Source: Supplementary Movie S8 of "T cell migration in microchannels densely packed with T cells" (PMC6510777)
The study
The authors fill PDMS microchannels (4 µm high, about 1.5 mm long, 15 to 80 µm wide, coated with ICAM-1) with activated mouse DO11.10 T cells at high density, as a model of crowded lymphoid tissue. They measure how the cells move in channels of different widths and in media of different tonicity.

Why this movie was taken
It belongs to the tonicity experiments, in which osmolality is changed to alter membrane tension. This is a 15 µm wide channel in hypertonic medium (culture medium with 140 mM sucrose, about 420 mOsmol; normal is 280), applied for 1.5 h before imaging. Grey is DiI fluorescence, a membrane dye that labels the cells unevenly and gives a speckle pattern. Red arrows are local velocity vectors calculated by particle image velocimetry (PIV); they are an overlay, not a stain. Single panel, channel running left to right, widefield fluorescence. One frame every 15 s; printed clock in mm:ss, 00:00 to 06:30. Scale bar 15 µm.

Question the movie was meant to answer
How do T cells packed in a narrow channel move in hypertonic medium, in speed, direction and local rotation?

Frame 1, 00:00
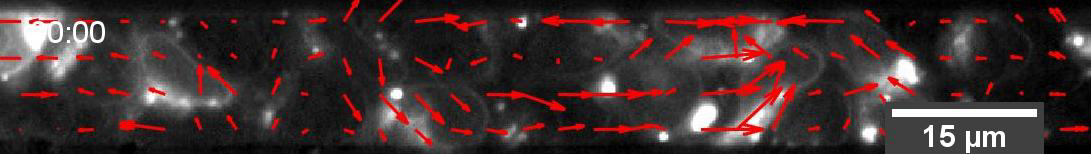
Activated T cells are packed into a channel 15 µm wide and only 4 µm high, so each is flattened and has room for roughly one neighbour beside it. Such cells normally crawl by polymerising actin at a leading edge while myosin II contracts the rear, and LFA-1 gripping wall-bound ICAM-1 supplies traction. In a crowd, each cell must also push past, follow or swap places with its neighbours.

After 1.5 h in sucrose medium, water should have left the cells, probably shrinking them and lowering membrane tension. That could ease protrusion and loosen the packing, or it could hinder motility through crowded cytoplasm; the movie tests how the group's speed, direction and rotation fare.

At the start the cells are motile but share no direction. Rightward vectors dominate the lower middle of the channel, while leftward ones run along the upper wall, an opposition that suggests local shear or rotation. Flows also converge on a group right of centre, where a faintly outlined cell, about 7–9 µm across, sits among slower vectors; the left stretch is mostly slow. DiI marks thin rims and intense patches, probably folded or internalised membrane. Dark areas may be poorly labelled cells rather than gaps, and vectors there are less reliable.

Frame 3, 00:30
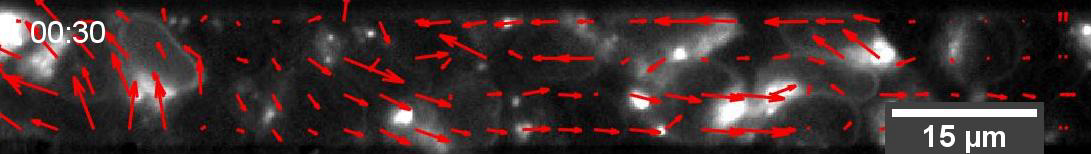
The cells right of centre are sliding past one another in opposite directions. Along the upper wall, an elongated cell heads left with a bright spot ahead of a long, tapering labelled body, whose trailing tip covers about 5 µm in 30 s. Below it, bright patches move right more slowly, about 2.5–3.5 µm. This opposed traffic gives the PIV field an anticlockwise shear, but it looks like neighbours passing rather than a cluster turning as a unit.

The faintly outlined cell noted earlier is not a stalled obstacle: its rounded front advances rightward by roughly 5–6 µm, apparently with bright patches trailing behind. Membrane gathered at a contracting rear (uropod) could explain that, though the patches may belong to neighbours.

Toward the left, a triangular cell draws in its lower corner and rounds up toward the upper wall, probably by myosin-driven rear retraction, while a cell at the far right barely moves. Hypertonic cells therefore remain motile and deformable, but this movie alone cannot show whether they are faster or slower than in normal medium.

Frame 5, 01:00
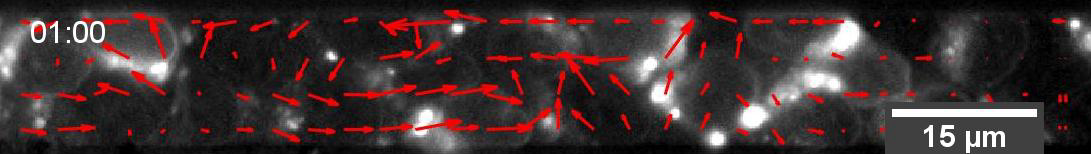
The crowd keeps sorting into two opposing lanes, leftward along the upper wall and rightward below, and several cells now reveal their polarity. Right of centre, an upper cell heads left about 3–4 µm with its brightest DiI patch behind a faint body. Beneath it, the outlined cell's front gains roughly 3 µm to the right, mostly in the first half of the interval, with patches strung out behind. A lower cell in the middle also advances rightward, bright end last. Label on the trailing side in both directions strengthens the idea of membrane collected at the uropod.

As the outlined cell slows, its patches spread apart and one spot appears near the lower wall, perhaps a rear still adhering to ICAM-1, or a neighbour's membrane.

The triangular cell at the left flattens along the upper wall and turns leftward, so its earlier rounding was probably part of reorientation. The elongated upper cell shortens as its tail draws in. The shear persists in the middle, still without a whole-cluster turn.

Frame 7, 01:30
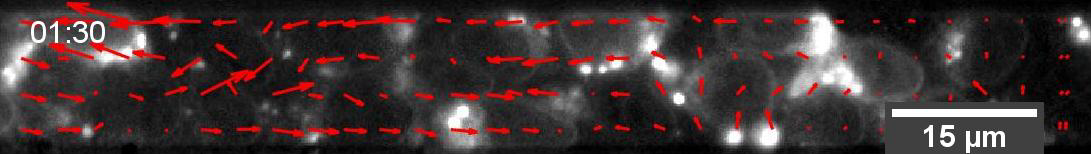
The opposing lanes now run through most of the channel: leftward motion reaches the left end along the upper wall, while the lower middle keeps moving right. A small membrane patch in the upper lane travels about 6 µm in 30 s. The formerly triangular cell slides left about 3 µm with its bright edge behind, confirming that it reoriented. The lower middle cell's bright rear advances almost 4 µm the other way.

The outlined cell has nearly stalled. Its front gains barely 1.5 µm while the patches behind it close up by about 2 µm, so it is probably retracting its rear with little new protrusion, perhaps held up by the nearly stationary cell ahead.

The bright spot noted near the lower wall slides about 2 µm rightward along it, and a larger patch drops about 2.5 µm to settle beside it. A firmly adhering rear should not slide like this, so the spot is more likely a neighbour's membrane, though a shed fragment is possible. The crowd still shears by cells passing each other, with no whole-cluster turn.

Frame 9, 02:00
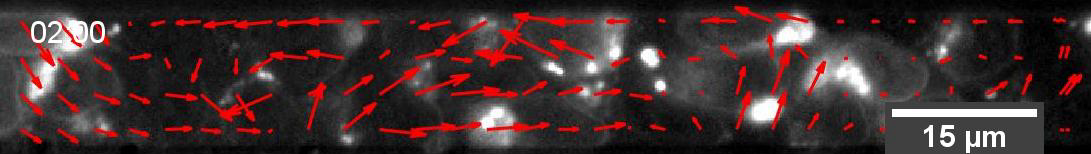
The two-lane exchange is now sustained, with individual cells passing at similar speeds. Several labelled patches in the upper lane travel about 3–5 µm leftward, while the lower middle cell's bright rear advances nearly 4 µm rightward, steadily across the interval. PIV now looks more swirl-like, with oblique vectors between lanes, but the patches stay in their lanes, so this is still shear rather than a cluster turning.

At the left end, the reoriented cell slides on about 4 µm with a small membrane spot following it, possibly on a trailing tether, as an opposing bright edge enters beneath it.

The outlined cell's front has stopped while its rear still draws in about 1–2 µm, supporting stalled protrusion with continued retraction. Behind it, the two lower-wall spots converge and lift about 2–3 µm off the wall. This coordinated movement fits membrane gathering at one cell's rear, probably the faint round neighbour's, better than passive shed fragments, though overlap remains possible.

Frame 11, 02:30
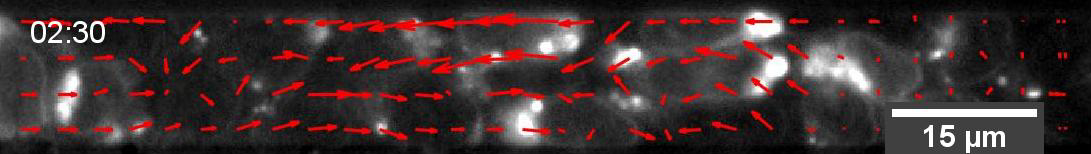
The crowd keeps exchanging places in opposing lanes, and the stalled region right of centre now reveals a cell polarised to the left. The bright patch that was lifting off the lower wall rises about 4 µm further, mostly in the first half of the interval, and sits at the narrow end of a teardrop-shaped body whose broad faint front spreads leftward. This corrects the earlier attribution to a faint round neighbour: the patch is more likely this cell's uropod, swinging in behind its front. The local upward vectors therefore probably record rear repositioning, not a cluster turning.

The outlined cell next to it is now almost motionless at both ends, so its rear retraction has also stopped.

At the left end, the reoriented cell leaves the view while the opposing cell advances about 2.5 µm rightward, its bright rear swinging square to its path behind a faint rounded front. Nearby, a beaded membrane strand separates, its upper part drifting left and its lower part right, perhaps membrane sheared between passing cells.

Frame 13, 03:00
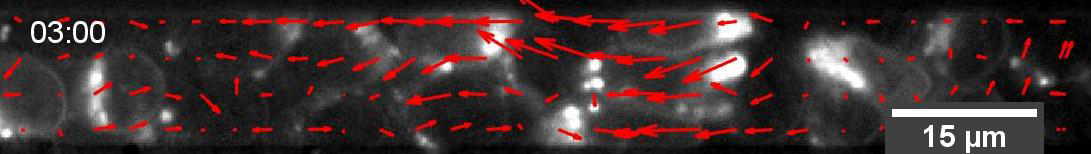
The leftward-polarised cell right of centre has finished swinging its rear and now travels. Its uropod patch stops rising and moves about 4–5 µm left, faster in the second half of the interval, as contraction pulling the rear in behind the advancing body would predict. The upper-lane patch beside it moves about 3 µm the same way, and both leave the stalled outlined cell behind, so that cell is not visibly tethered to them. Ahead, another upper-lane cell's bright rear covers about 7 µm at a nearly even pace, so its rear follows without visible snagging.

The rightward lane persists below: the lower cell's bright rear gains nearly 5 µm, and at the left end one cell advances about 3 µm with another following it in. PIV now shows leftward flow along part of the lower wall, but labelled patches beneath the leftward cell shift right, so those vectors probably reflect its bright rear or mismatched speckles. The lanes are still passing, not reversing or rotating together.

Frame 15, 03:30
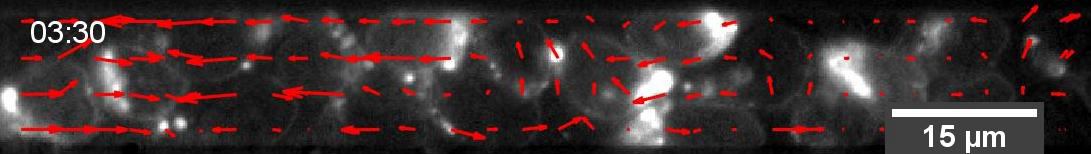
Two oppositely polarised cells now pass at close quarters, each hauling in its rear. The leftward cell's uropod moves about 7 µm, faster in the second half. Just beneath it, the lower cell's bright rear advances nearly 8 µm rightward at a steady pace, until the two rears lie side by side. Both bodies shorten, the upper one rounding up and the lower one's faint front gaining about 5–6 µm, less than its rear, so rear contraction is probably outpacing protrusion. The rears slide past without visibly stopping each other, suggesting any adhesion between them is weak or brief.

Speeds vary within a lane: the upper-wall patch behind this pair shifts only 1–2 µm, while those farther left move 3–4 µm. At the left end, the follower closes on the slowing rightward cell, and its own bright rear enters. The outlined cell no longer sits quite still: its bright rear draws in just over 1 µm behind an almost motionless front.

The lower-wall leftward flow midway contradicted that rear's rightward path, supporting a PIV mismatch; the upward vectors now seen between lanes likewise reflect passing, not a cluster turning.

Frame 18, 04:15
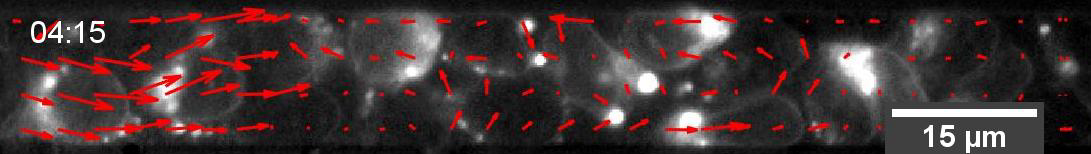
The rightward lane at the left end is gaining ground as two cells enter in file. The leader's bright rear advances about 5.5 µm in 45 s, speeding up after the first 15 s, and its faint round front keeps pace, so protrusion and rear contraction are balanced. The follower gains about 4 µm and drops back, so the earlier slowing was brief. PIV now points rightward almost across the width there, yet an upper-wall patch still slips left about 6 µm past the leader, so the vectors overstate one-way flow.

At the passing pair, the lower cell moves on, front and rear both gaining about 4 µm, while the leftward cell it has just passed comes to a halt. The clustered bright membrane resolves into three round beads. One is the lower cell's rear. The upper bead stalls at the tapered end of the leftward cell, so it is probably still that cell's uropod, now stationary; the cell's leading patches slip on about 2 µm, then stop. A smaller bead beneath drifts left and then partly back; it may be another part of this cell's rear or a pinched-off fragment.

The outlined cell only creeps, its rear gaining about 1 µm.

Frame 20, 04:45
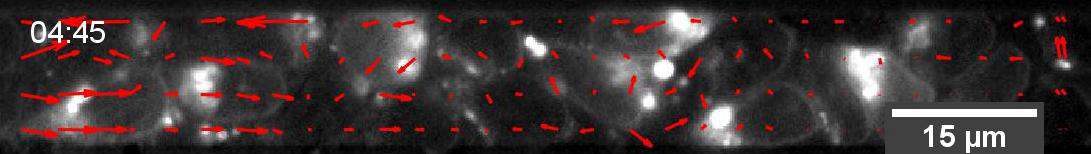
The cell that had been travelling left in the passing pair is now turning back, so direction can change within single cells as well as between lanes. Having halted, it swings its broad faint body down from the upper lane and pushes its lower right edge about 4 µm rightward, while its old leading patches stay behind near the upper lane. The two beads at its former rear ride rightward with it: the smaller moves about 3.5 µm, mostly in the first 15 s, the larger about 2 µm, only in the second half. An upper-lane cell slides left above them by about 3 µm, so blocked space or contact may have prompted the turn, though neither is tested here. The beads no longer mark a rear; they may be membrane still to be moved to the new one, or surface fragments.

The lower cell's front slows to under 2 µm while its rear draws in about 3 µm. It is nearing a faint cell at the lower wall, wedged behind the outlined cell, and may be meeting resistance.

At the left end PIV recovers the opposition it missed: an upper-wall patch slips about 7 µm left at a steady pace. Beneath it, the leader's front gains 4–5 µm and its rear about 4 µm, and the follower keeps pace as its scattered rear label regroups, probably by contraction.

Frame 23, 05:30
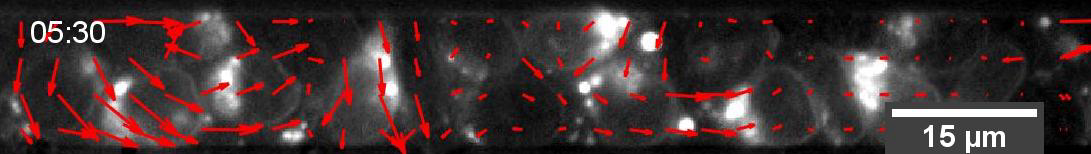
A queue is forming in the rightward lane, while the leftward lane above it still flows. The lower cell's front has stopped against a faint cell at the lower wall, which is itself wedged behind the outlined cell, and its rear creeps in only about 1.5–2 µm, supporting the earlier hint of resistance. Behind it, the cell that turned has completed its reversal: its rounded front gains about 4 µm rightward, and the paired patches that led it leftward now trail, moving 6–7 µm right and downward. T cells in hypertonic medium can thus reverse polarity within about a minute.

The two disputed beads separate, the smaller riding near the new front along the lower wall and the larger rising, then slipping left with the upper-lane traffic. They are therefore unlikely to mark one uropod.

Toward the left, another leftward cell leaves its lane: it swings down across the channel until its body meets the lower wall, its bright rear shifting about 3.5 µm left and 2 µm down. The downward PIV vectors there follow this real movement of one cell, not cluster rotation. At the left end the follower gains 4–5 µm while the leader slows to 2–3 µm, narrowing their gap.

Two upper-lane patches move left about 8 and 9.5 µm at a steady pace, so persistent crawling continues where the path is open.

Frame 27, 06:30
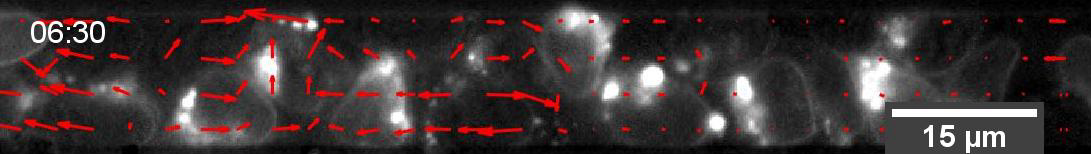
Opposing cells now meet head-on at the left, so obstruction has spread into the leftward lane. The leftward cell that had swung across pulls its upper end down about 3 µm in the first 15 s, then sits triangular against the lower wall, in the leader's path. The leader's rear gains nearly 4 µm, then stops and lifts slightly. The follower advances steadily, about 7 µm at its rear and a little more at its front, and wedges beneath it. Local upward vectors may partly record the leader turning, but its faint front leaves that uncertain.

Another leftward patch still slips about 10 µm, leaving the upper wall and stretching into beads as a rounded cell enters rightward above it. Lanes are therefore flexible paths through available space.

In the queue, the lower cell stays parked and the outlined cell creeps under 1 µm; the turned cell behind gains only 2–3 µm, probably nudging the small bead ahead. The larger bead sinks separately, again arguing against one uropod. Next in line, a faint cell that had been moving right backs up about 4 µm at both ends, so a second cell reverses behind the jam, by its own polarity change or by being pushed.

Across the movie, these hypertonic T cells crawl both ways, pass, jam and turn back without sustained collective rotation; judging their speed needs isotonic controls.

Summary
Each flattened T cell probably pushes a faint, rounded front forward with actin and hauls in its rear by myosin contraction, gripping ICAM-1 through LFA-1; none of these molecules is labelled. DiI-bright membrane often trails behind the moving body, which reveals polarity. After 1.5 h in sucrose the cells remained motile but shared no direction. From 00:30 to 02:00 they sorted into two loose lanes, leftward along the upper wall and rightward below. The outlined cell right of centre advanced until about 01:00, paused by 02:00–03:00, then only crept, about 1 µm/min. Opposing cells passed closely at 03:00–03:30, and by 04:15 rightward cells were entering the left end in file. The leftward cell of the passing pair halted by 04:15, turned from 04:30 and was crawling right by 05:30. The lower rightward cell stopped by 05:30 against a faint cell wedged behind the outlined one, starting a queue; a faint cell further back then reversed (05:45–06:30). From 05:00 a leftward cell swung down to the lower wall, and by 06:30 it faced the incoming rightward cells head-on. The lanes are therefore temporary paths set by available space.

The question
The movie answers partly. Direction is clear: traffic ran both ways, averaging about 4 µm/min leftward near the upper wall and 4 µm/min rightward near the lower, so the net flow was almost nil. Free cells commonly covered 3–5 µm in 30 s (about 6–10 µm/min), with bursts near 16 µm/min, while obstructed cells nearly stopped (02:30–06:30). Local rotation was brief: opposing lanes and single turning cells produced shear and swirl-like vectors, but labelled patches passed instead of circling, so I saw no sustained cluster rotation. PIV sometimes disagreed with visible cells (03:00, 04:15), so its vectors alone are weak evidence. In the study's companion movies of 15 µm channels, about 84% of tracked label patches in normal medium and 93% in hypotonic medium moved the same way, at roughly twice the mean speed along the channel (10–11 against 5 µm/min). That fits slower, less aligned movement in hypertonic medium, but with one channel of each, and cells differing between them, it does not prove an effect.

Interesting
First, bright DiI trails cells moving in either direction. It could mark folded or internalised membrane at the uropod, perhaps increased by shrinkage; in other work, endo-lysosomes of polarised mouse T cells gather there (PMC13503823). I am fairly confident of the usual rear position, but not of its cause. Co-imaging uropod and endosome markers across tonicities would test this.

Second, the outlined cell's front stopped slightly before its rear (01:30–02:30), and the lower cell also stalled front first (04:45–05:30). Blocked protrusion may thus halt cells while contraction briefly continues, and one slow cell can seed a queue. The sequence is visible but rests on few cells; the cause is uncertain. Actin and myosin reporters, with artificial obstacles, could separate contact from intrinsic pausing.

Third, a leftward cell turned back within about a minute (04:15–05:30): its former leading patches became the trailing ones, while two beads from its old rear moved on separately. I am fairly confident of the reversal, less so of the beads, which could be old uropod membrane not yet relocated or shed fragments dragged by neighbours. Whether crowding triggers the turn is untested. Mixing cells carrying two membrane dyes with a polarity reporter, imaged confocally, would show ownership and timing.

